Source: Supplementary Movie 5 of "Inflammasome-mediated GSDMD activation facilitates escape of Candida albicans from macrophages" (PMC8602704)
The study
The authors infect mice and cultured macrophages with the fungus C. albicans and test what the inflammasome and the pore-forming protein GSDMD do in the encounter between macrophage and fungus.

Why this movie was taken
Potassium leaving the cell is a known trigger of inflammasome activation, and raising potassium outside the cell blocks this efflux. Mouse bone marrow-derived macrophages were kept for 1 h without added KCl (top row, "Untreated") or with 30 mM KCl (bottom row), then infected with wild-type, serum-opsonised C. albicans at a multiplicity of infection of 10. Left panels: brightfield merged with propidium iodide (PI, red). Right panels: PI alone. PI does not cross intact membranes; it marks cells whose plasma membrane has lost integrity. 20x dry lens, inverted microscope; one image every 5 min for 6 h. No clock or scale bar is visible in the frames supplied.

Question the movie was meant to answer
Does raising extracellular potassium change how macrophages and fungus behave together, and the number and timing of PI-positive cells?

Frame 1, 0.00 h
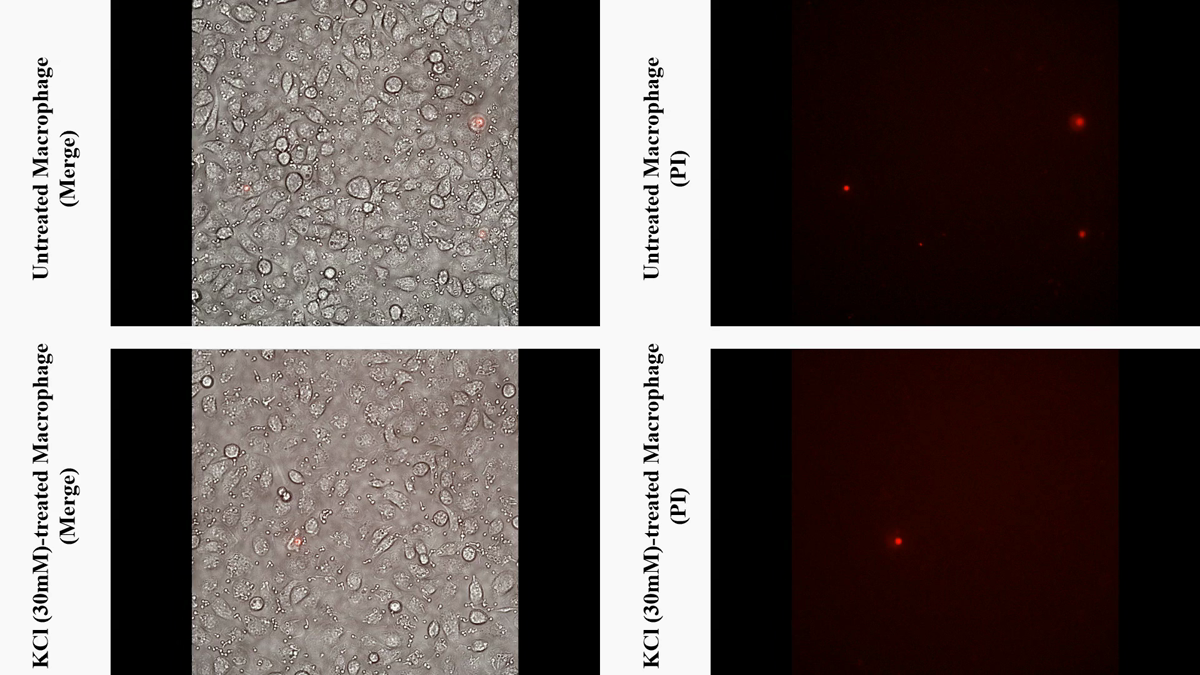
Mouse bone marrow-derived macrophages are meeting opsonised C. albicans, and nearly all of them still hold their membranes intact. The macrophages lie as a layer of spread, granular cells with some rounded, refractile ones. The many small round bodies among and over them are most likely yeast, and in both fields some already carry a short stalk, most likely a germ tube or elongated bud. Filamentation therefore seems to have begun before filming, although no long hyphae are evident. At this magnification I cannot tell bound yeast from engulfed yeast.

Serum opsonins normally let macrophages grip yeast through complement and Fc receptors and engulf it. In other work, the fungus then switches to hyphae inside the phagosome, stretching and damaging it. Potassium loss from the macrophage can trigger NLRP3, caspase-1 then cleaves GSDMD, and GSDMD pores can lead to lysis. Raising external potassium to 30 mM weakens the outward gradient, so the experiment asks how much of the coming death depends on efflux. PI reports only lost membrane integrity; hyphal piercing or fungal candidalysin could admit it too.

About three clear PI-positive spots plus a faint speck appear in the untreated field, and one in KCl. These are probably cells or debris damaged before filming, too few to show a treatment effect. The untreated field also looks more crowded, and PI background is higher in KCl, so later counts need comparing with each field's own start.

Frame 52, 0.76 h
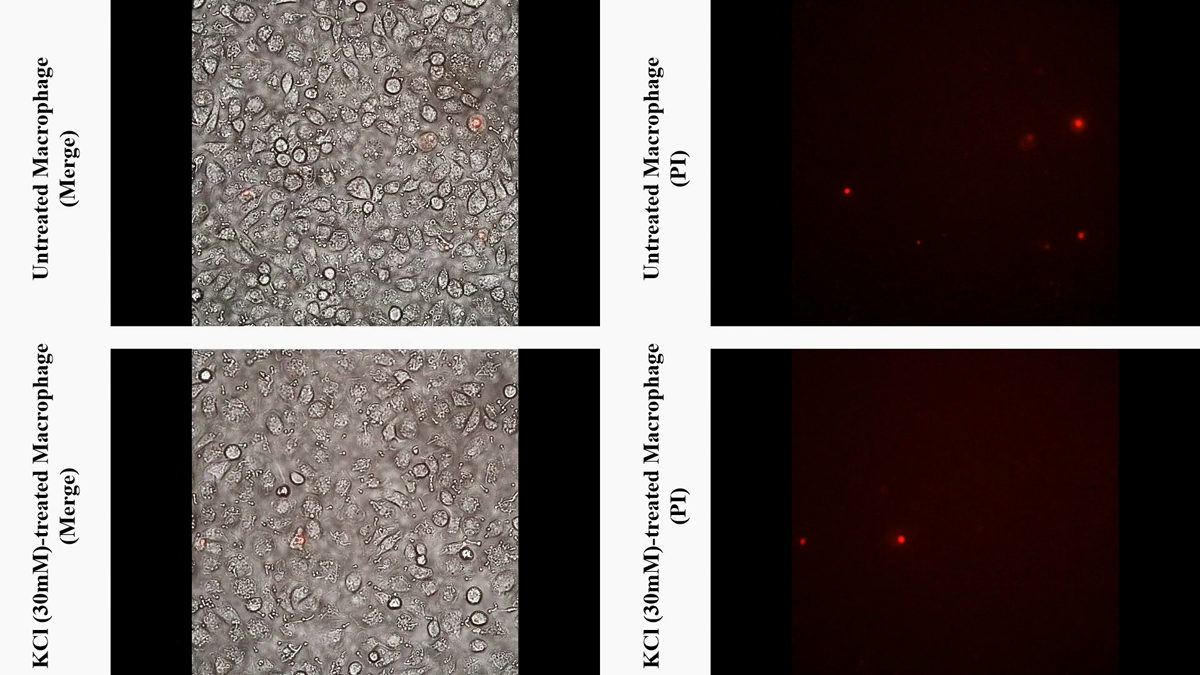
The yeast are germinating on and inside the macrophages in both conditions, with almost no lysis yet. Many now carry distinct germ tubes, and short rods are packed within several macrophages, so the fungus is probably elongating in phagosomes as well as outside. Fewer yeast lie free between cells, and more sit on or within macrophages that look coarsely granular, which fits opsonin-driven uptake, in which actin pulls membrane around each yeast; a sharper focus exaggerates the outlines. Some free yeast remain in KCl, but high potassium visibly prevents neither clustering nor germination, and no long hyphae are evident. The first image is held until about 0.45 h, so these changes were recorded over only about 25 minutes.

In the untreated field, one macrophage beside an already PI-positive cell becomes dimly positive across its body between 0.6 and 0.8 h, as expected when PI has just begun entering and binding nucleic acid. A fainter speck also appears. The KCl field gains one small spot at its edge, which may have moved into view. Membrane failure this early and this rare could reflect prior damage as easily as GSDMD pores, and one event per field shows no potassium effect.

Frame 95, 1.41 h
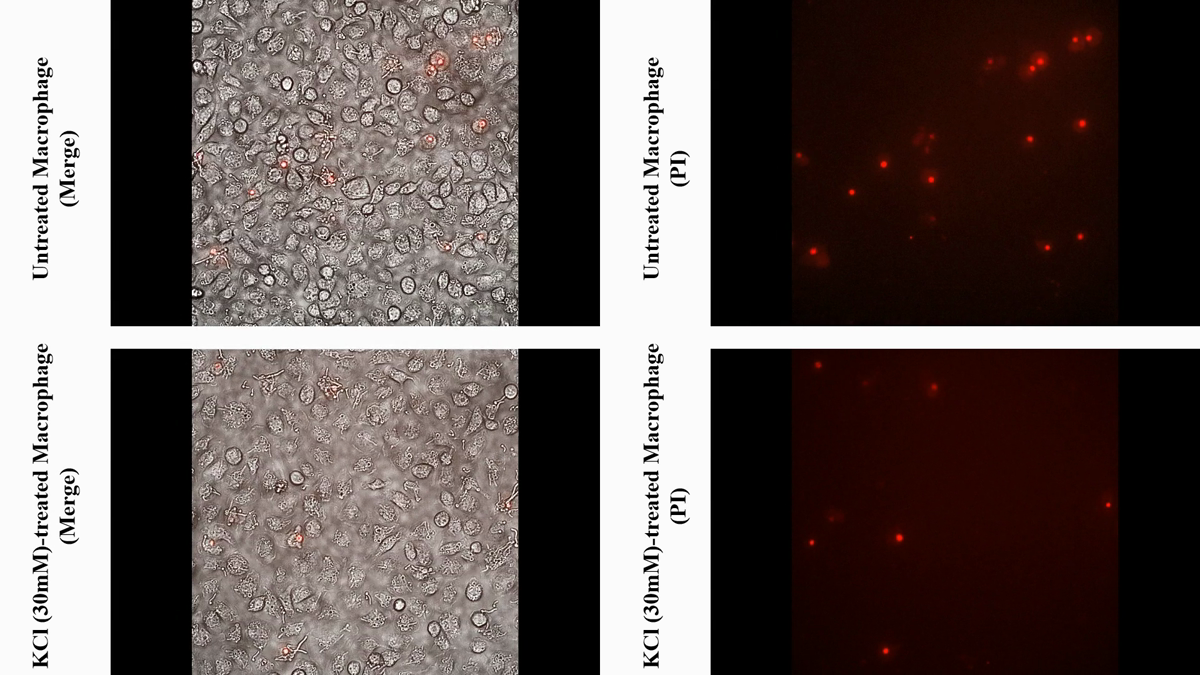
Macrophages have begun to lyse in earnest as the fungus within and around them lengthens from germ tubes into hyphae. In the untreated field, PI-positive spots rise from about five to roughly fifteen, mostly after 1.0 h; the KCl field goes from two to about six, plus two faint ones, several appearing only at the end. Short, branching hyphae now project from clumps and from the outlines of macrophages in both fields, some beside PI-positive cells, so 30 mM KCl does not block filamentation. Several macrophages in KCl are distorted by filaments yet still exclude PI.

Individual macrophages first show a dim, diffuse haze, then within about 10 to 20 minutes one compact bright spot. PI probably binds cytoplasmic RNA first, then concentrates on nuclear DNA as cytoplasm leaks away.

Fewer deaths in KCl fit a role for potassium efflux upstream of GSDMD, but that field is sparser, and 30 mM KCl also raises osmolarity and depolarises cells. Deaths in KCl could reflect incomplete inhibition, hyphal piercing or candidalysin.

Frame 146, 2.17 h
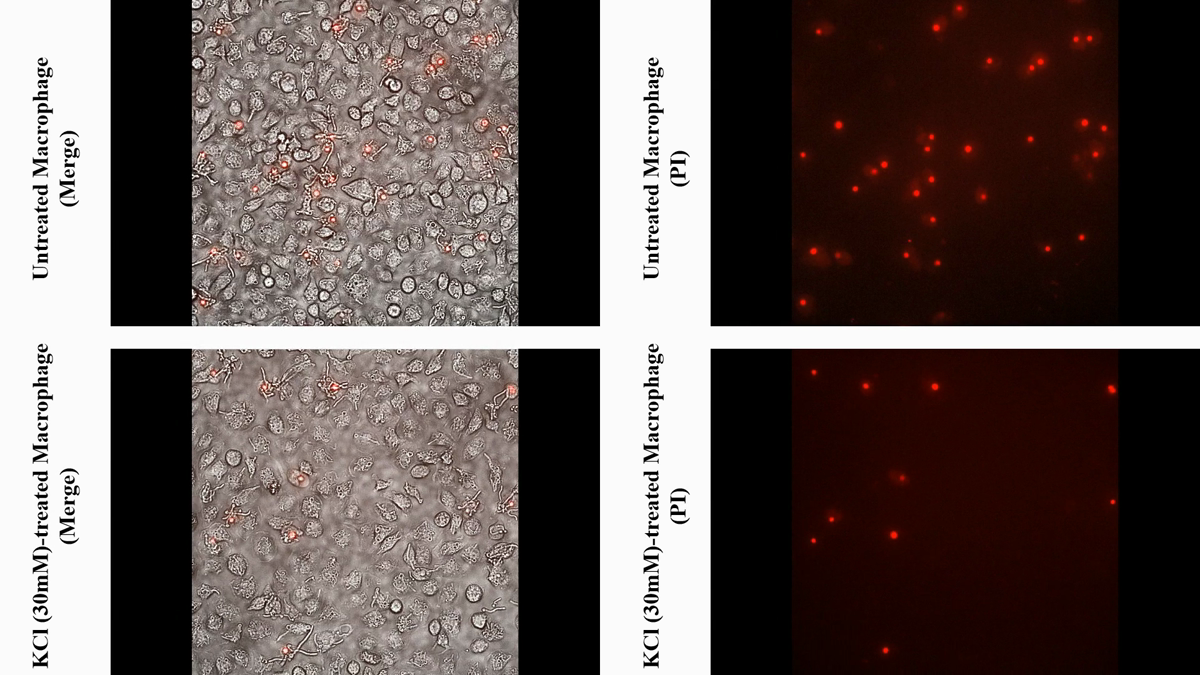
Macrophages keep lysing one by one, and the gap between conditions now lies in the rate of new membrane failures. PI-positive spots in the untreated field about double, from roughly fifteen to just over thirty, with new ones arriving throughout. The KCl field reaches about ten, but two of these are the cells already faint at 1.41 h, so only about two macrophages newly admit PI. The difference in crowding seems too small to account for this alone. Several cells again pass from haze to a compact bright spot within about 8 to 15 minutes.

Hyphae lengthen and branch in both fields, and in KCl some lie against PI-negative macrophages. Filaments are therefore not immediately lethal there, which fits potassium efflux helping to turn fungal injury into GSDMD-driven lysis. PI cannot confirm that pathway, and osmotic or depolarising effects remain possible. Untreated deaths gather around fungal clumps, probably reflecting local fungal load, and the KCl deaths also sit mostly beside filaments.

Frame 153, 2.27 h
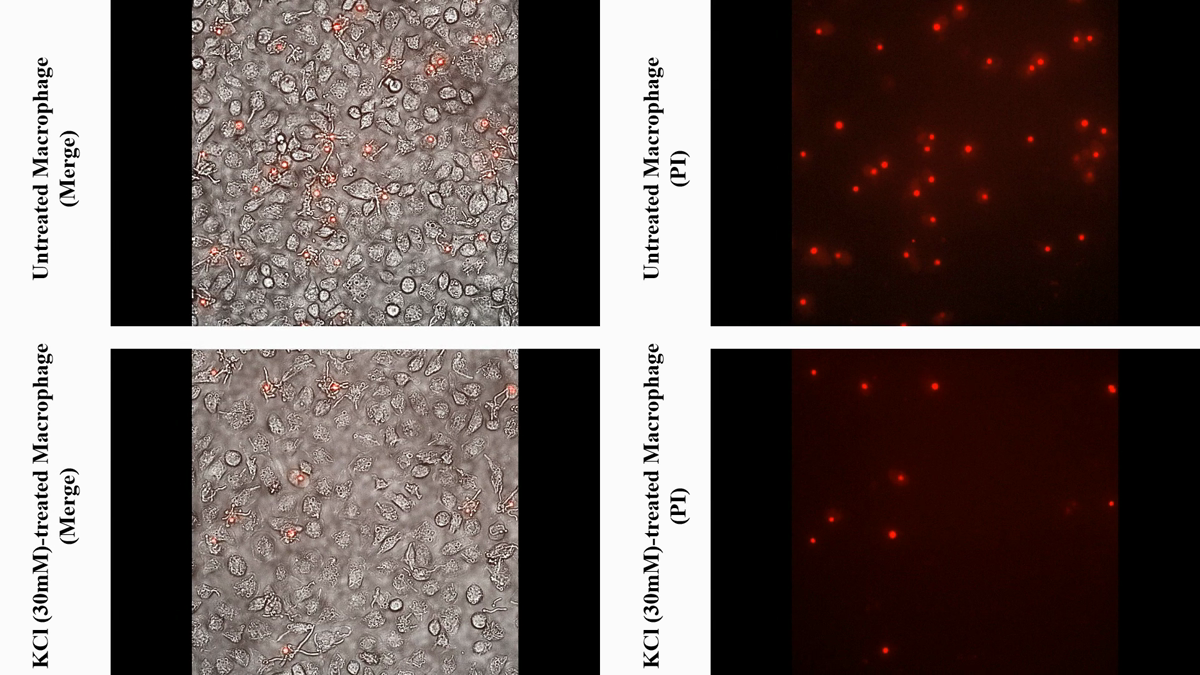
Macrophages keep losing membrane integrity one at a time in both conditions. In the untreated field, one cell near existing deaths, only faintly hazy at 2.17 h, becomes a compact bright spot in about one 5 min imaging step. A hazy cell in the group beside the right edge also gains a core. Another spot appears at the field edge, where it may have moved into view.

In KCl, the macrophage that was hazy at 2.17 h now shows a sharper, brighter spot, probably its nucleus as PI concentrates on DNA. A second macrophage, among filaments, begins to admit PI faintly. High potassium therefore still permits lysis, and once PI enters, staining progresses much as in untreated cells. This suggests KCl acts on how often cells reach membrane failure rather than on what follows, though two cells are slim evidence.

With images 5 min apart, my earlier haze-to-spot times of 8 to 15 min are only coarse, and some cells are evidently faster. Hyphae change little over this short interval.

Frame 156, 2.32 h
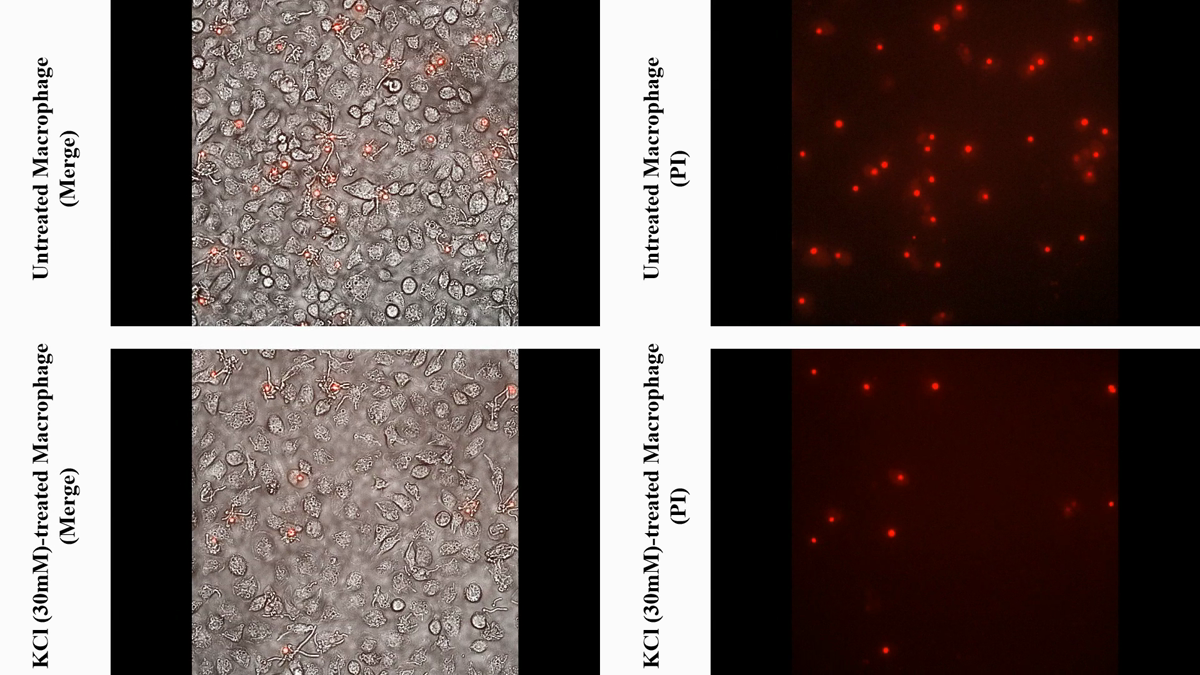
Macrophages in both conditions are starting to admit PI, but few have yet reached full nuclear staining. In the untreated field, a cell that was hazy among existing deaths now shows a more distinct spot, probably its nucleus. Two other macrophages near the top of that field gain a faint haze, one clearer than the other, which suggests newly leaky membranes.

In KCl, the macrophage among filaments brightens only a little and stays patchy, with two or three dim foci rather than one nucleus. Its PI could be binding cytoplasmic RNA around fungus-filled compartments, or two overlapping cells could be leaking. A second, very faint haze appears lower in the field and persists as the background dims, so it is probably real.

The KCl-treated cell's slow, patchy staining weakens my suggestion that potassium leaves the steps after PI entry unchanged, though a small lesion or hyphal puncture could also explain it. Hyphae barely change.

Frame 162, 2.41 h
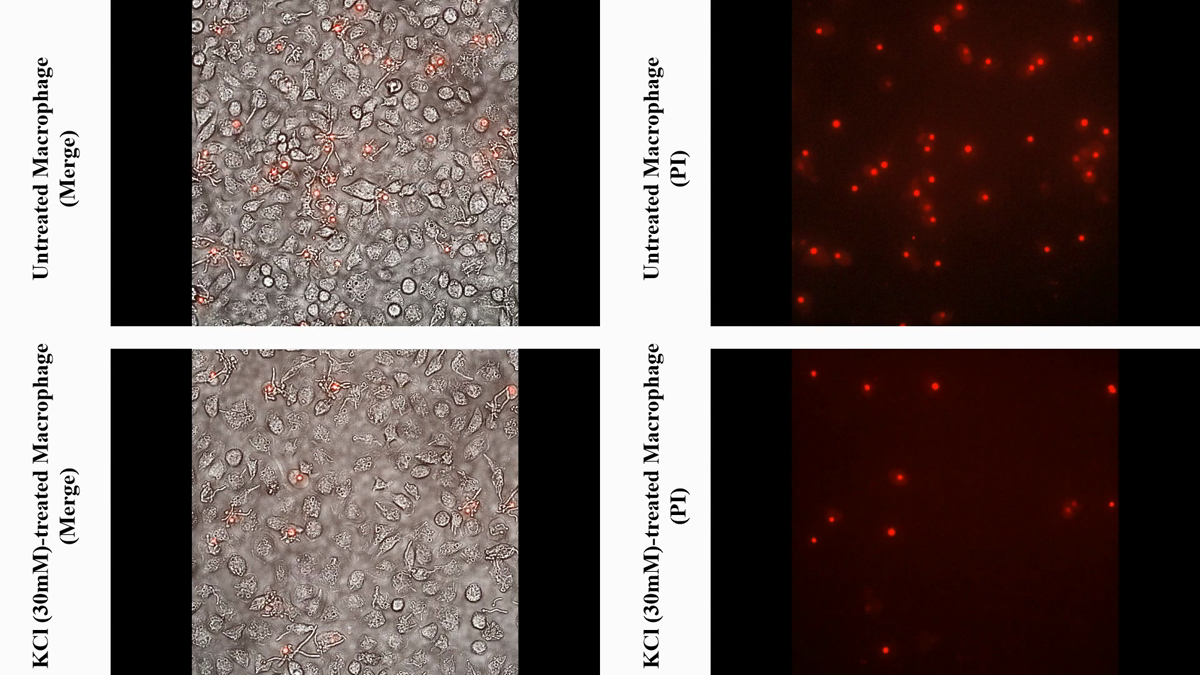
Macrophages that had just begun to leak are now moving toward full nuclear staining, at different speeds even within one condition. In the untreated field, the clearer of the two hazy cells near the top brightens strongly and gains a denser core, while its neighbour brightens too but stays a faint haze. A dim cell among the central deaths develops a distinct spot, probably its nucleus, and a new haze appears at the left edge beside fungal filaments.

In KCl, the patchy macrophage among filaments brightens modestly but still lacks one dominant nuclear spot. The faint haze lower in the field becomes clearer, and another faint one appears beside the long hyphae near the bottom, suggesting a newly leaky cell. High potassium therefore still does not fully prevent membrane failure.

Because the fainter untreated cell has stayed hazy since about 2.17 h, slow staining need not be a potassium effect, as I suggested at 2.32 h; lesion size probably varies between cells. Hyphae change little.

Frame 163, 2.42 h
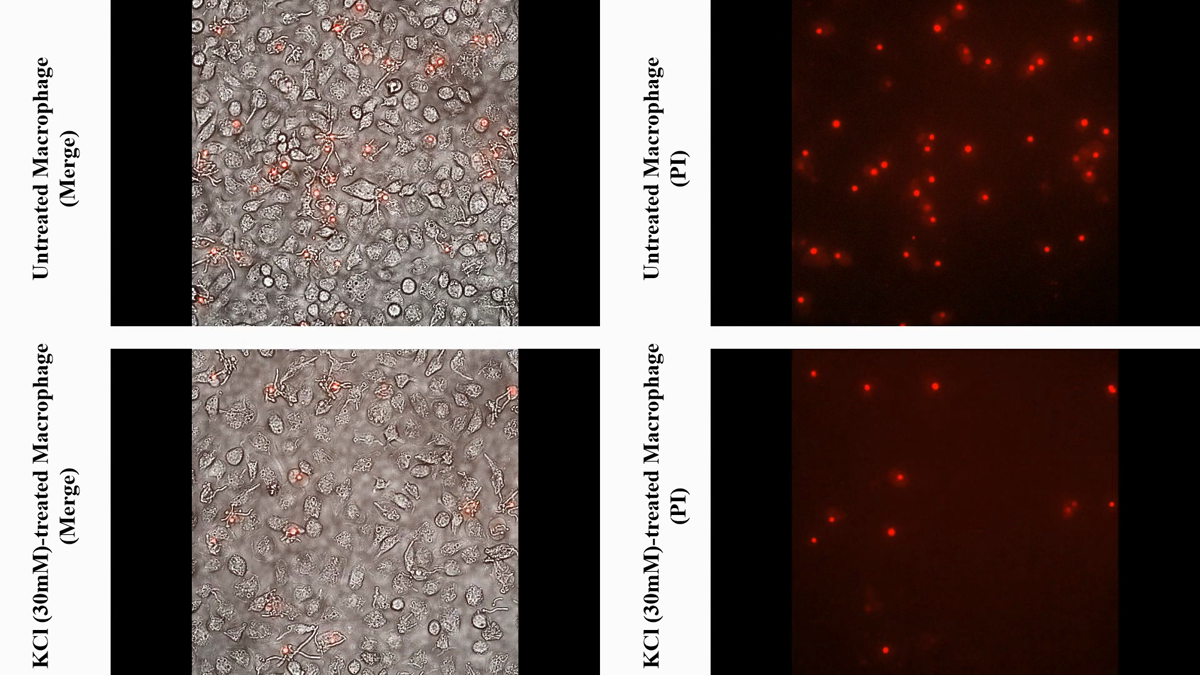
One macrophage in high potassium is becoming leakier over this interval, which is shorter than one 5 min imaging step. It lies beside the long hyphae near the bottom of the field, where a very faint haze was already visible; in the merge the PI tint over it now roughly doubles, while the tint far from any dying cell stays flat. The KCl PI panel does not yet show this rise, only a small increase in background across the field, probably because the two panels do not update together. The haze farther left also deepens in the merge.

The patchy macrophage among filaments still holds two dim foci without one dominant nucleus. The untreated cells keep the same PI pattern, including the lingering haze around several bright nuclei, which is probably PI on RNA still held in the cell remnants.

Some PI-negative macrophages in KCl appear to shift their outlines slightly, as living, motile cells would, while the hyphae show no clear growth. This interval is too brief to compare death rates.

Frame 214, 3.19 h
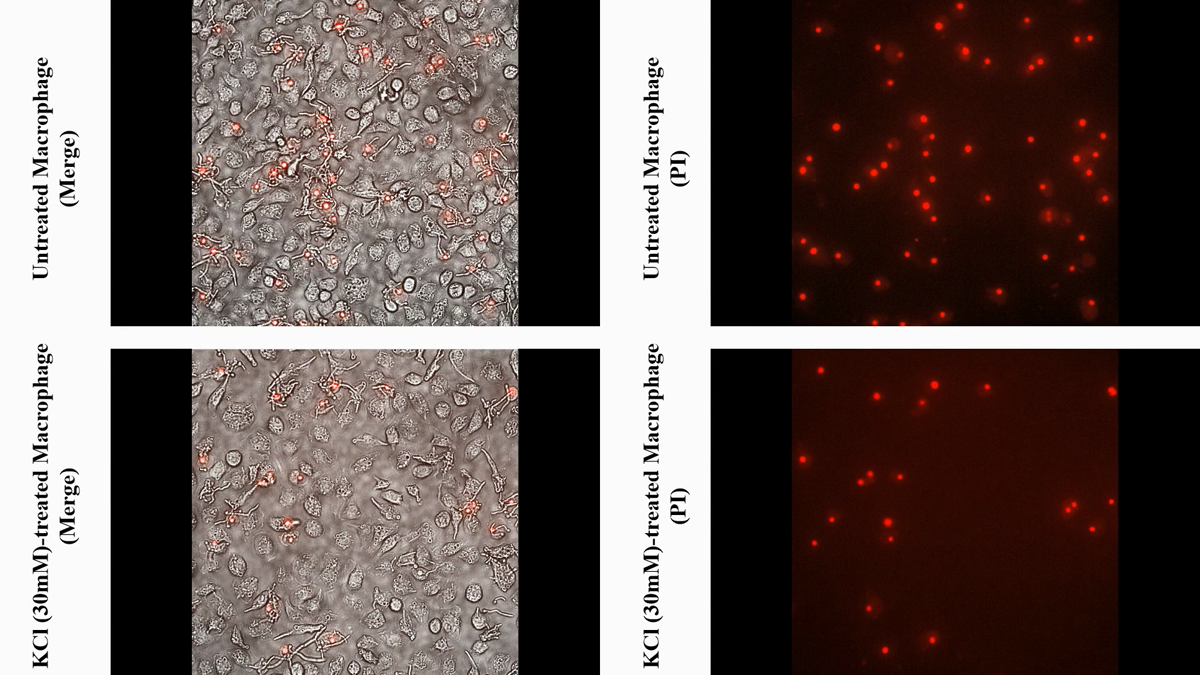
Macrophages in high potassium are now losing membrane integrity much faster than before. KCl spots roughly double, from about ten to just over twenty, with at least seven cells newly admitting PI, compared with about two between 1.41 and 2.17 h. The untreated field gains about fifteen, reaching the mid-fifties. It still has more deaths, but the difference in rate has narrowed, so KCl may delay lysis more than prevent it. Hyphae have lengthened in both fields, and many KCl deaths lie beside them. Piercing or candidalysin may therefore be adding a route less dependent on potassium efflux, though incomplete inhibition would look similar. In other work, candidalysin both triggers NLRP3 through potassium efflux and lyses phagocytes without the inflammasome (PMC6189146), so it could act on either side of the KCl block.

The patchy KCl signal resolves into two compact spots, favouring two overlapping cells or a binucleate one. Some cells pass from haze to spot within about 10 minutes, while one KCl cell takes about 30.

The leaky KCl cell beside the bottom hyphae condenses to a bright, probably nuclear, spot early in this interval.

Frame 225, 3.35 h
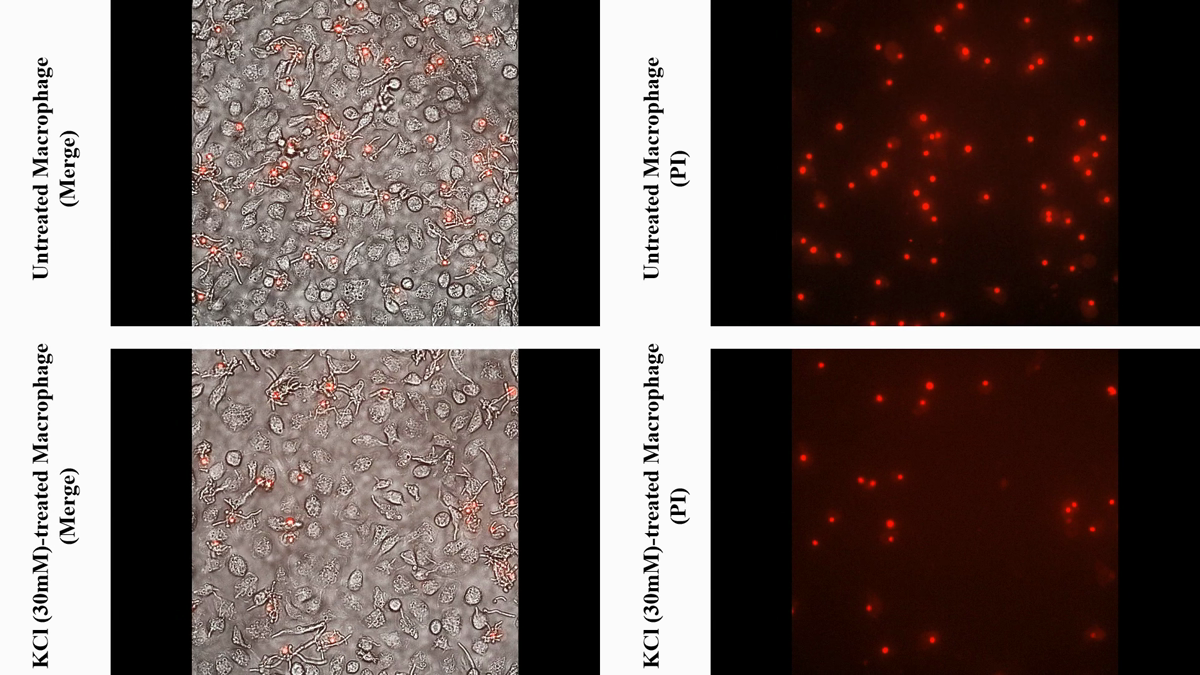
Macrophages lose membrane integrity in both fields over these roughly 10 minutes, with untreated cells finishing nuclear staining while KCl cells mostly begin to leak. In the untreated field, the hazy pair beside existing deaths sharpens into compact spots, probably nuclei, and a neighbour gains one too. A cell near fungal filaments goes from faint haze to a distinct spot in about one imaging step, and another in the central cluster also condenses.

In KCl, about four macrophages newly admit PI: one near filaments at the lower right, already with a dim core, one at the right edge, one beside the stained cluster there, and one near the top. All lie close to filaments, and none is yet a fully bright nucleus. A fifth, very faint isolated haze in the sparsely filamented centre is too weak to separate from debris. New leakage in KCl is at least as frequent as in the untreated field over this short window, which fits my suggestion that the rates have narrowed, although the numbers are small.

Some PI-positive nuclei shift slightly, including one of an adjacent KCl pair. Lysed cells cannot crawl, so growing hyphae or living neighbours probably push them, although hyphal elongation is barely resolved.

